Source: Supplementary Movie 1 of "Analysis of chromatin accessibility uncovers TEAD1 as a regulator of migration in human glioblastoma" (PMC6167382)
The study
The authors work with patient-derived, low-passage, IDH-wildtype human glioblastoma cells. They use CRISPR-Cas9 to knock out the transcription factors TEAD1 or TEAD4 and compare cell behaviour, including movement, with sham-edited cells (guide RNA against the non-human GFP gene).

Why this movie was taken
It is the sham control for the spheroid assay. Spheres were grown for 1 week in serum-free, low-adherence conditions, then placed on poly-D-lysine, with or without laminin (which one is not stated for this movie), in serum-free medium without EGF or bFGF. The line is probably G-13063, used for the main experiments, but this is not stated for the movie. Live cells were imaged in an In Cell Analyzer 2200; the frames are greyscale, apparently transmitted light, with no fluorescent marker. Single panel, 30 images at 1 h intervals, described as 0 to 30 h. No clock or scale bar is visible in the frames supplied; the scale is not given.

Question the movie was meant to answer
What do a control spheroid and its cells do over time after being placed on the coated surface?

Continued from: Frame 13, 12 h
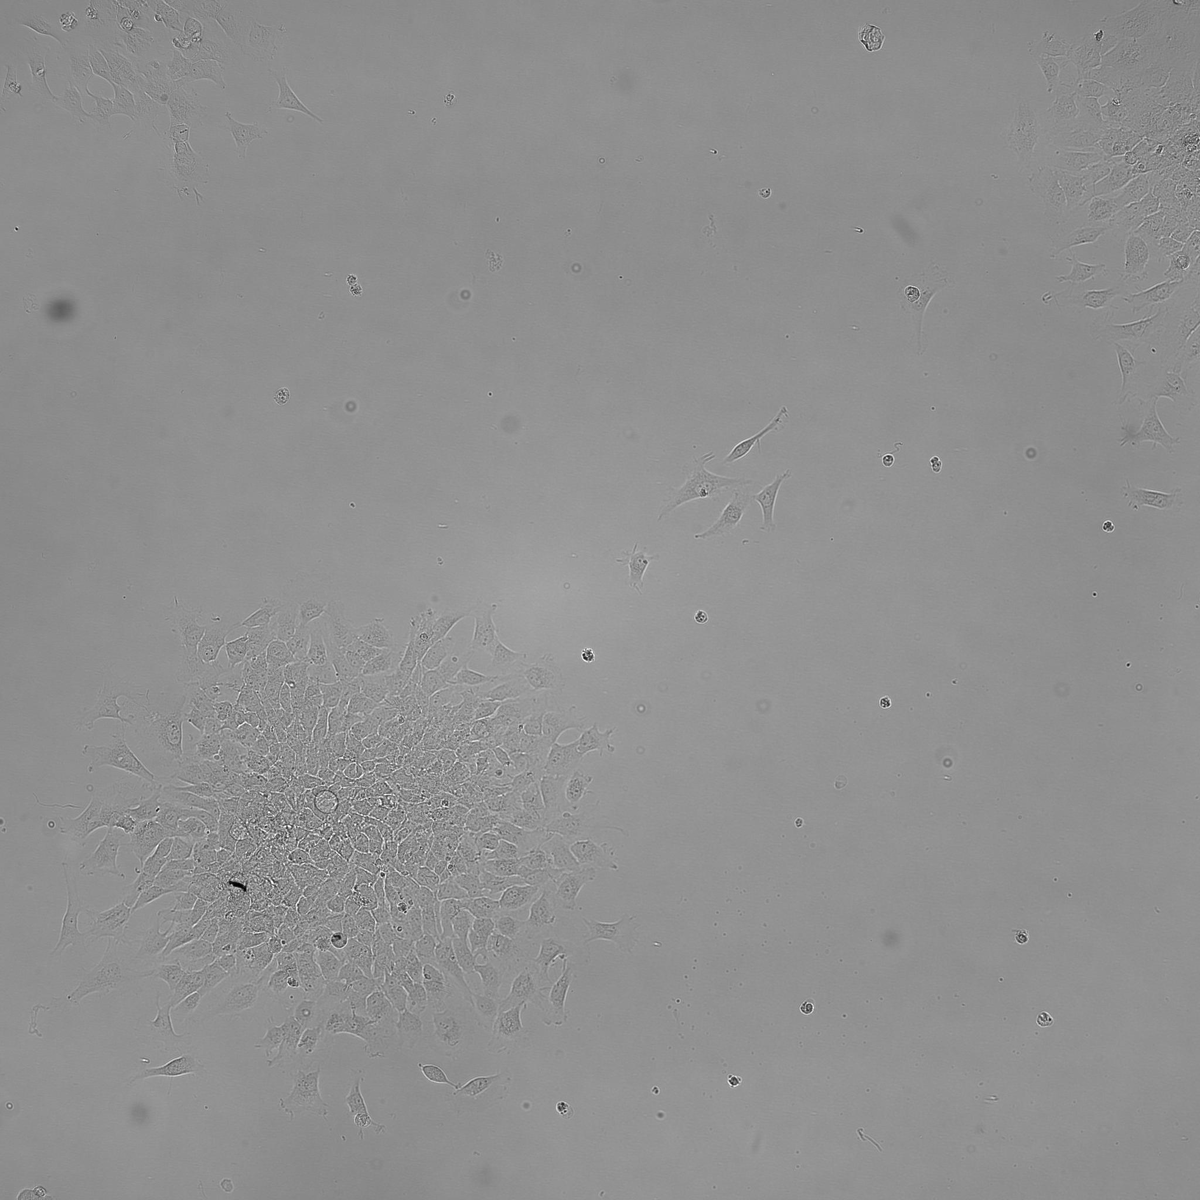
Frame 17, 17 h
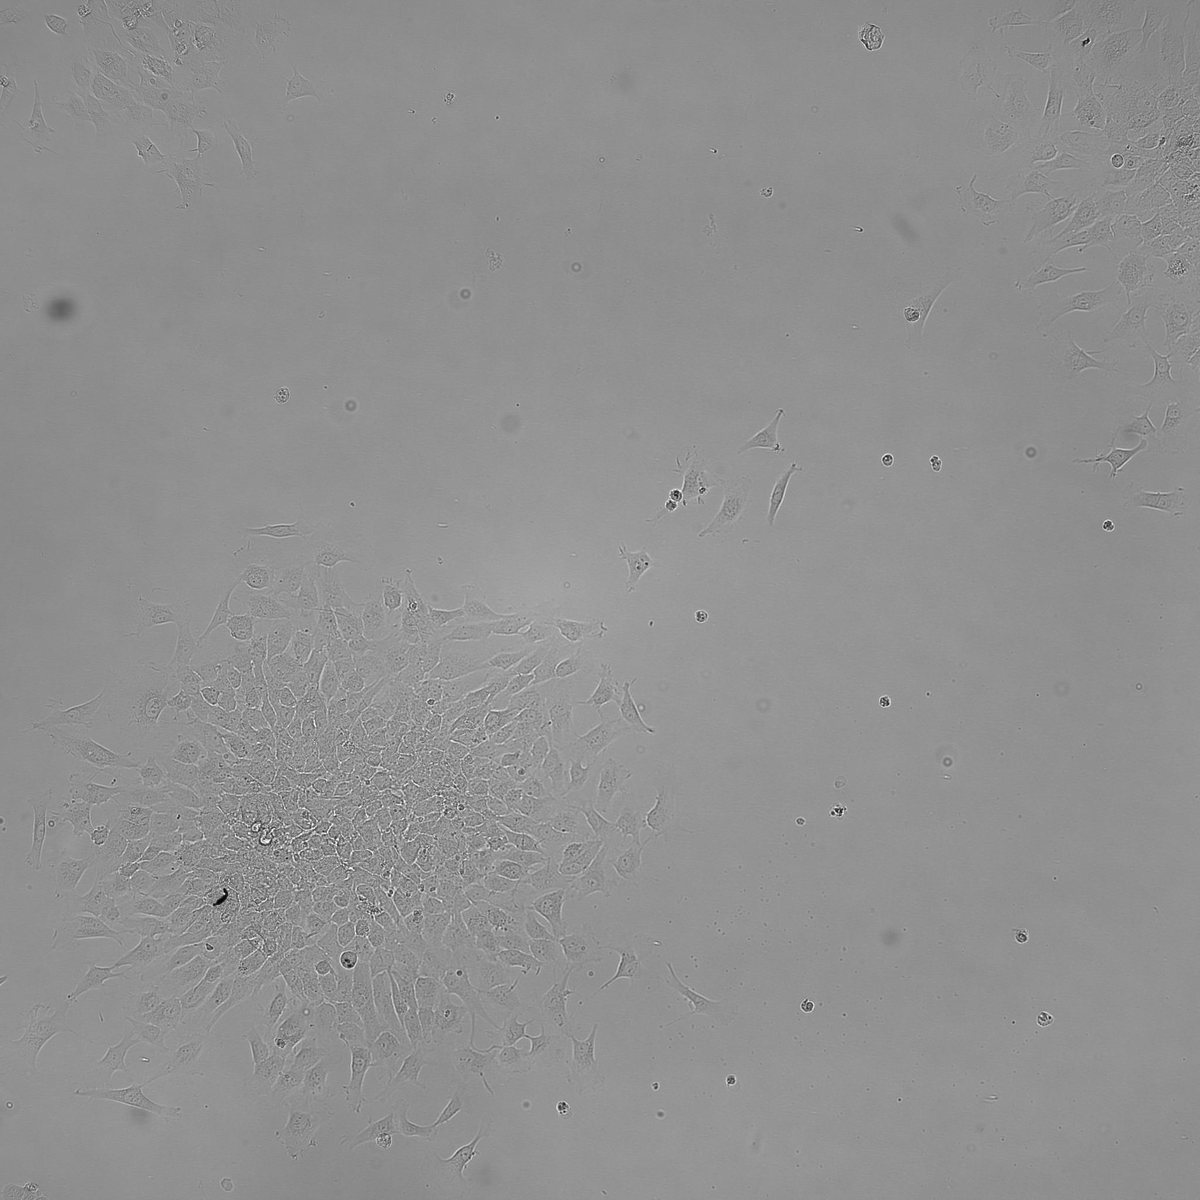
The sheet keeps dispersing from its edge, widening by roughly a fifth over five hours. Rim cells are spindle-shaped or triangular, with gaps opening around more of the edge and several cells now free below the sheet. Behind them, flatter cells stretch into radial files, probably as loosening crowding gives them room. The centre remains touching and polygonal.

The small group offers a contrast: its cells have reshaped and reoriented but made little net progress, and its stellate cell barely moved. Cells can therefore move without a crowd, but neighbours probably supply direction through contact repulsion and open space; differences between cells could also contribute.

Division continues at a low rate. The large mid-sheet sphere was gone within an hour, another stood on one flank at 13 h and had flattened by 14 h, and a touching pair in the lower sheet at 16 h has also flattened. Near the lower rim a sphere at 16 h is now replaced by small angular cells joined by thin bridges, probably daughters respreading.

Not all round pairs are daughters. Two dark-speckled round bodies came in across open surface too fast for crawling and by 14 h had lodged on the stellate cell, where they remain; they are probably drifting dead or unattached cells.

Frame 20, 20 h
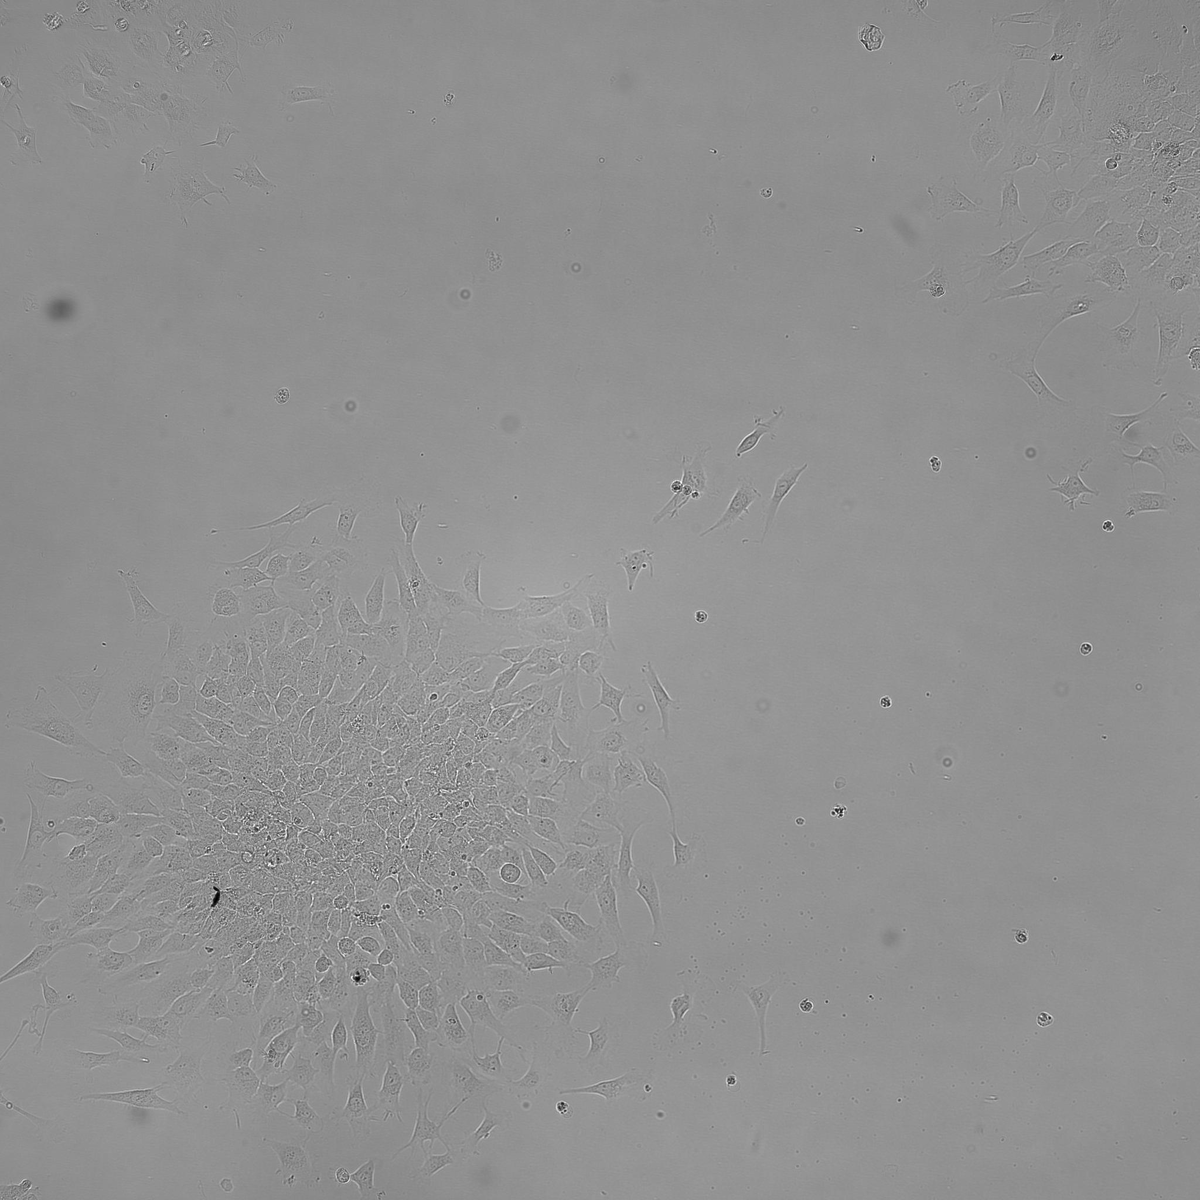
The dispersing sheet is now thinning mainly by losing cells from its edge, while its centre stays joined. Free cells below the sheet moved roughly another cell length outward in three hours, and more spindle-shaped or triangular cells line the rim. The touching interior still seems to be dispersing in order, probably because inner cells stay confined until those outside make room. The last refractile round bodies over the old core have also faded, either flattening in, dying or drifting off. Some cells are now reaching the field's edge, so spread on that side is underestimated.

The small group again changed shape with almost no net travel, further supporting the idea that neighbours supply direction.

Rounding has more than one cause here. A polygonal cell near one flank of the sheet became a smooth, large sphere within an hour, probably entering mitosis. By contrast, a smaller round cell loaded with dark granules has stayed rounded for about ten hours while riding outward with the lower sheet. Over the last hour its smooth outline broke into blebs, as it had briefly at 16 h. That long, fluctuating rounding fits stress or slow death better than division. The earlier mitotic candidates instead flattened within an hour.

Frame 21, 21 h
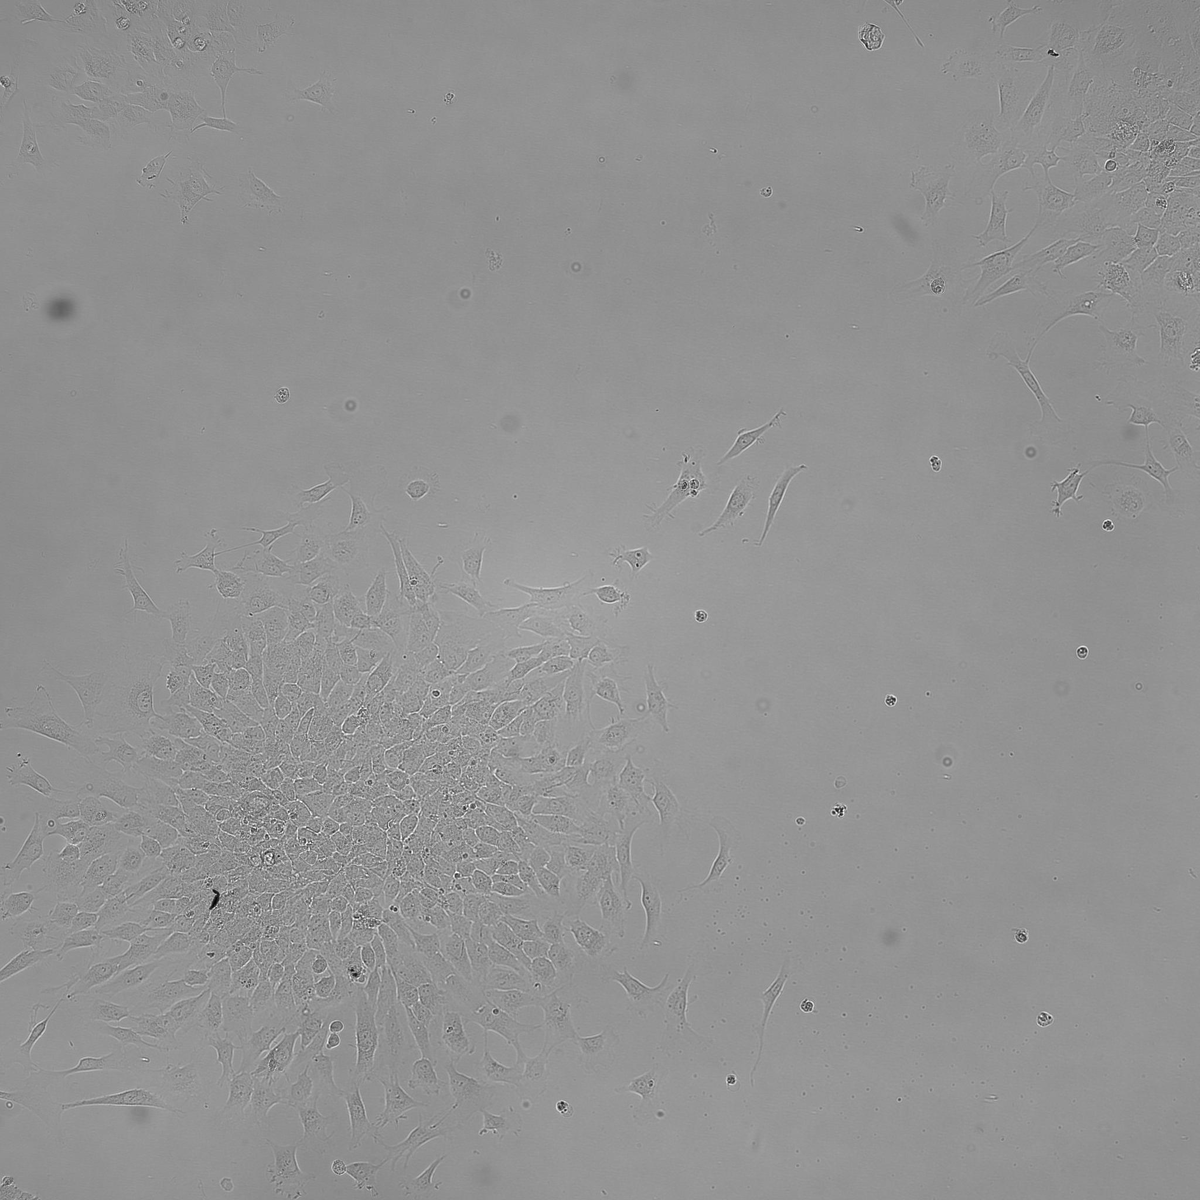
Dispersal continues at the edge while at least one cell has probably completed division inside the sheet. The large smooth sphere seen near the flank at 20 h is gone, and smaller, flatter cells now lie beside its former place. They are probably its daughters respreading, although neighbours filling in could look similar. The cell with dark granules is still blebbed, so its prolonged rounding differs from one that resolves within an hour.

A touching pair of small round cells has also appeared in the lower sheet, where no round cell stood an hour earlier. These are probably fresh daughters, like the pair seen at 11 h; their respreading would be the test. A spindle-shaped cell on the upper rim has been replaced by a lone round cell just outside it, probably the same cell rounding up. Another rim cell has contracted into a blebbing body, which could be mitosis, stress or early death.

Meanwhile a cell on the outer flank has lost its neighbour contact and moved about one cell width outward. A free cell below has also advanced, crawling onto a small round body that had lain still before it arrived, so dispersing cells meet and may collect debris.

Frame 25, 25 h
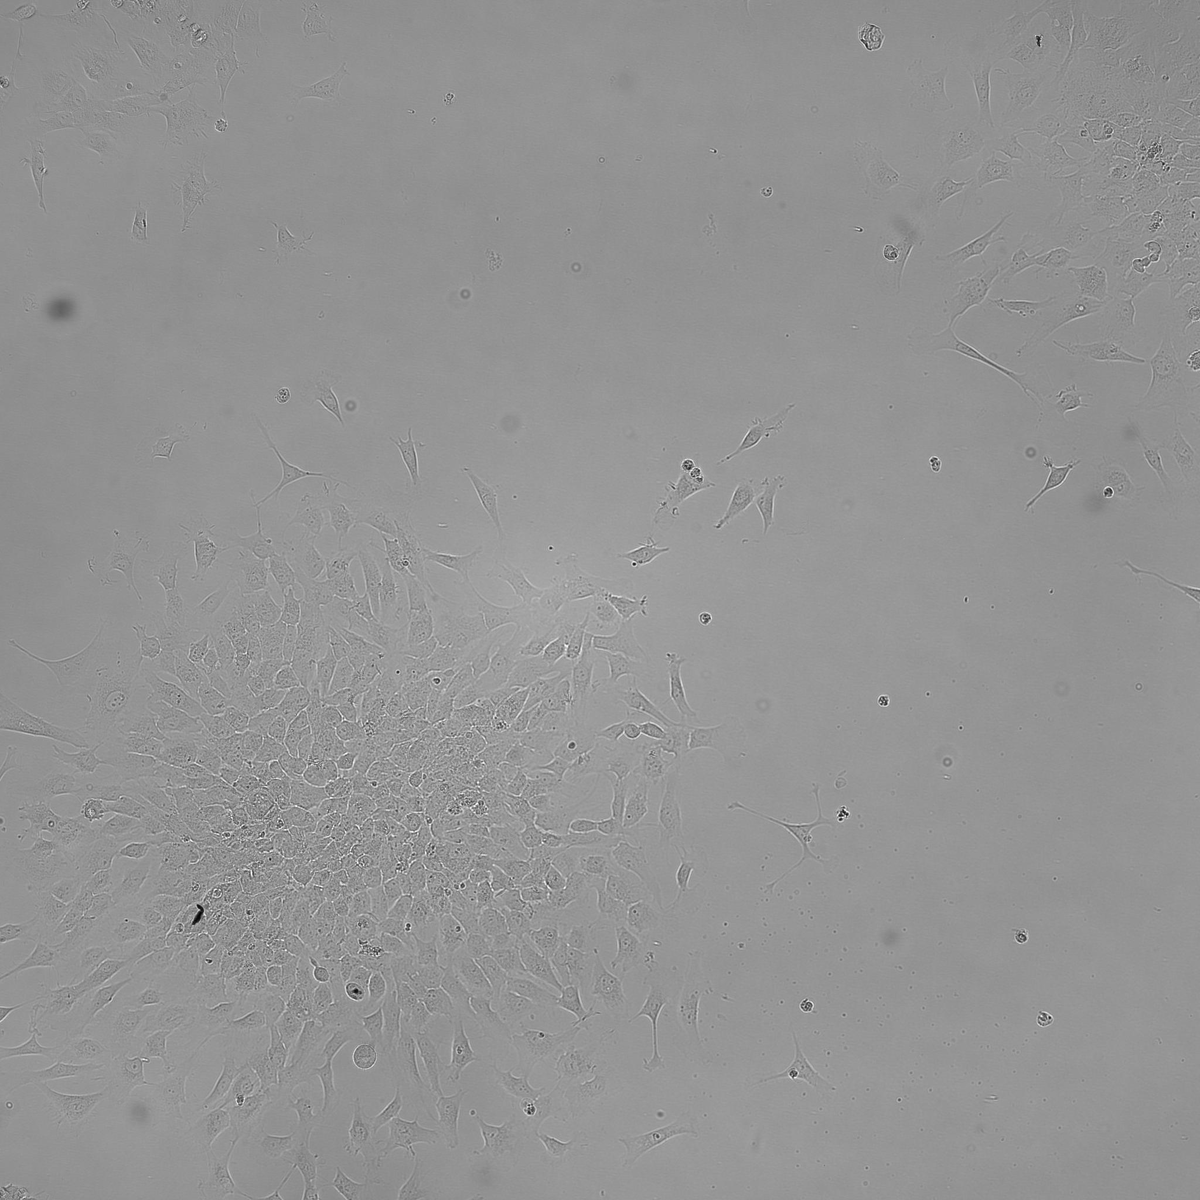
The sheet is now shedding cells from its upper rim as it did earlier from below. At 21 h one round cell stood outside that rim; now several spindle-shaped or branched cells lie free there. A free cell off the outer flank crawled about another cell length outward, then put out several long processes, so losing contact does not stop migration. Behind that flank a smooth space has opened between joined cells, either a gap or one very flat cell.

The touching round pair passed the respreading test: by 22 h small, flat, joined cells lay there, supporting division. Another large sphere came and went within an hour, and a new one now stands in the lower sheet, so cycling probably continues without added growth factors.

Blebbing and rounding are often reversible. The round upper-rim cell and the contracted, blebbing rim cell both respread. An isolated cell beyond the sheet blebbed all over at 22 h and was spread again an hour later, with no second cell beside it. The cell with dark granules has regained a smooth outline since 23 h, so it had not simply broken up.

A second free cell reached a round body that had lain still for at least six hours and then carried it along, so the body is attached to the cell or inside it.

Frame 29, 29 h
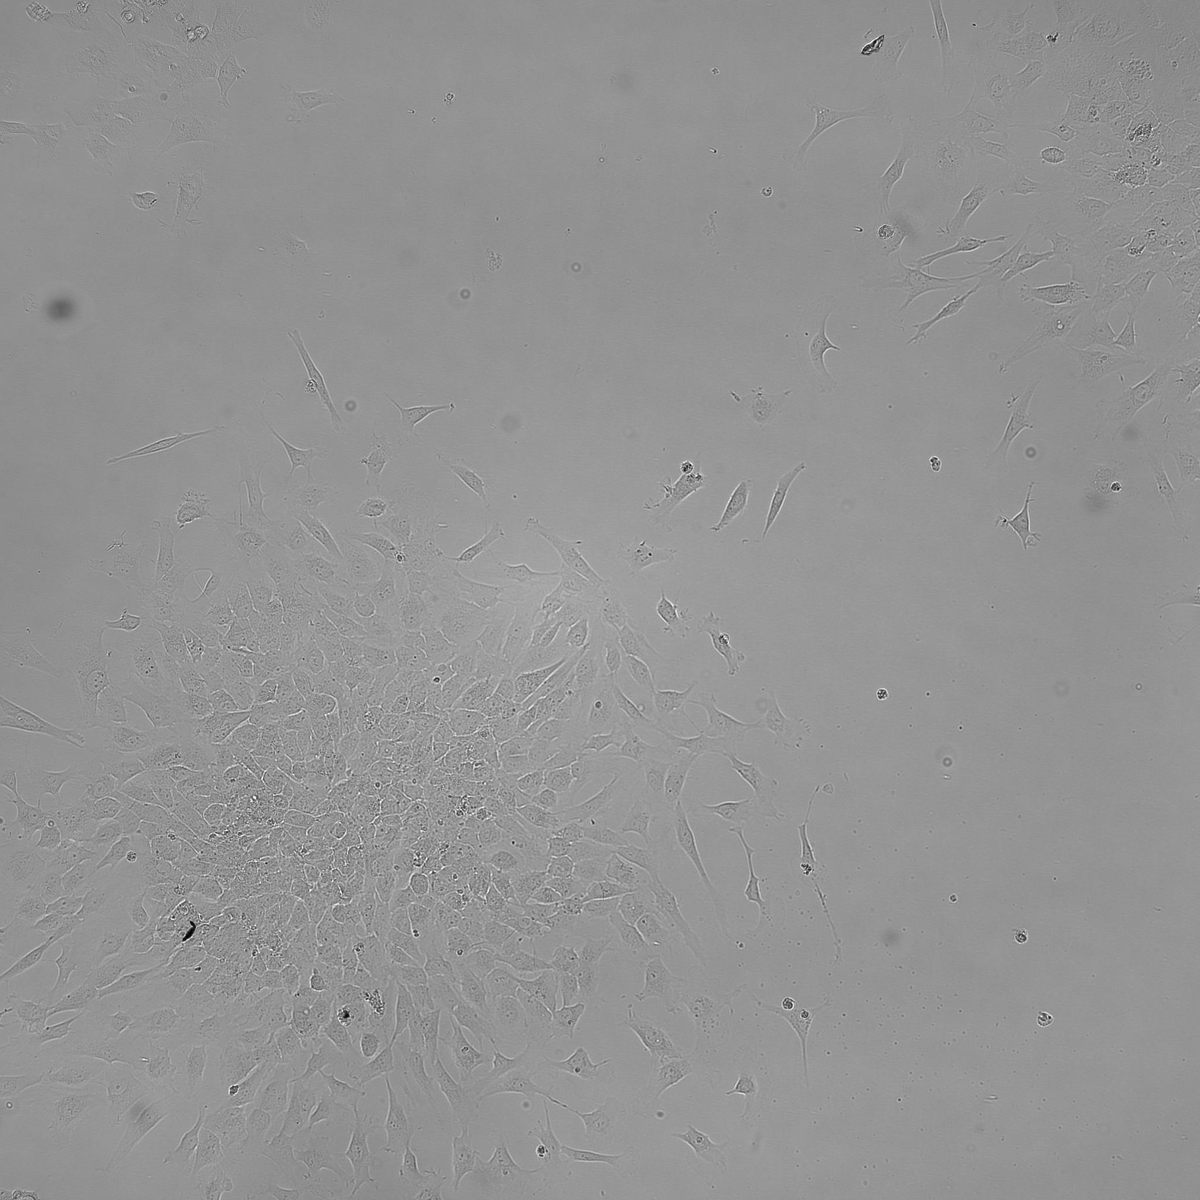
Outward dispersal continues along the upper rim and outer flank, while the centre remains a packed, joined sheet. More spindle-shaped and triangular cells now stand free beyond the flank, roughly one to two cell widths further out, and long bipolar cells lie beyond the upper rim. The neighbouring cluster also sends elongated cells into open surface, consistent with crowding and contact repulsion biasing direction. The small group again reshapes with little net travel.

The smooth space seen at 25 h has shifted outward and narrowed to a slit as cells moved along it, so the sheet can close gaps as well as open them.

The sheet gives another well-resolved division near the upper flank: a cell rounded, became a touching pair an hour later, then respread within another hour. The large sphere in the lower sheet also vanished within an hour, as mitosis would predict. An upper-rim cell that rounded and blebbed at 28 h has respread, so blebbing again proved reversible.

Free cells are collecting round bodies. Three that had lain still for hours each began to move once a cell reached them, then travelled with it. Peripheral cells of other spreading aggregates engulf particles and debris [PMC5691206]; here, uptake and simple sticking look alike. One carrier drew in its side processes and became bipolar with thin, beaded extensions, probably repolarising, though stress is possible.

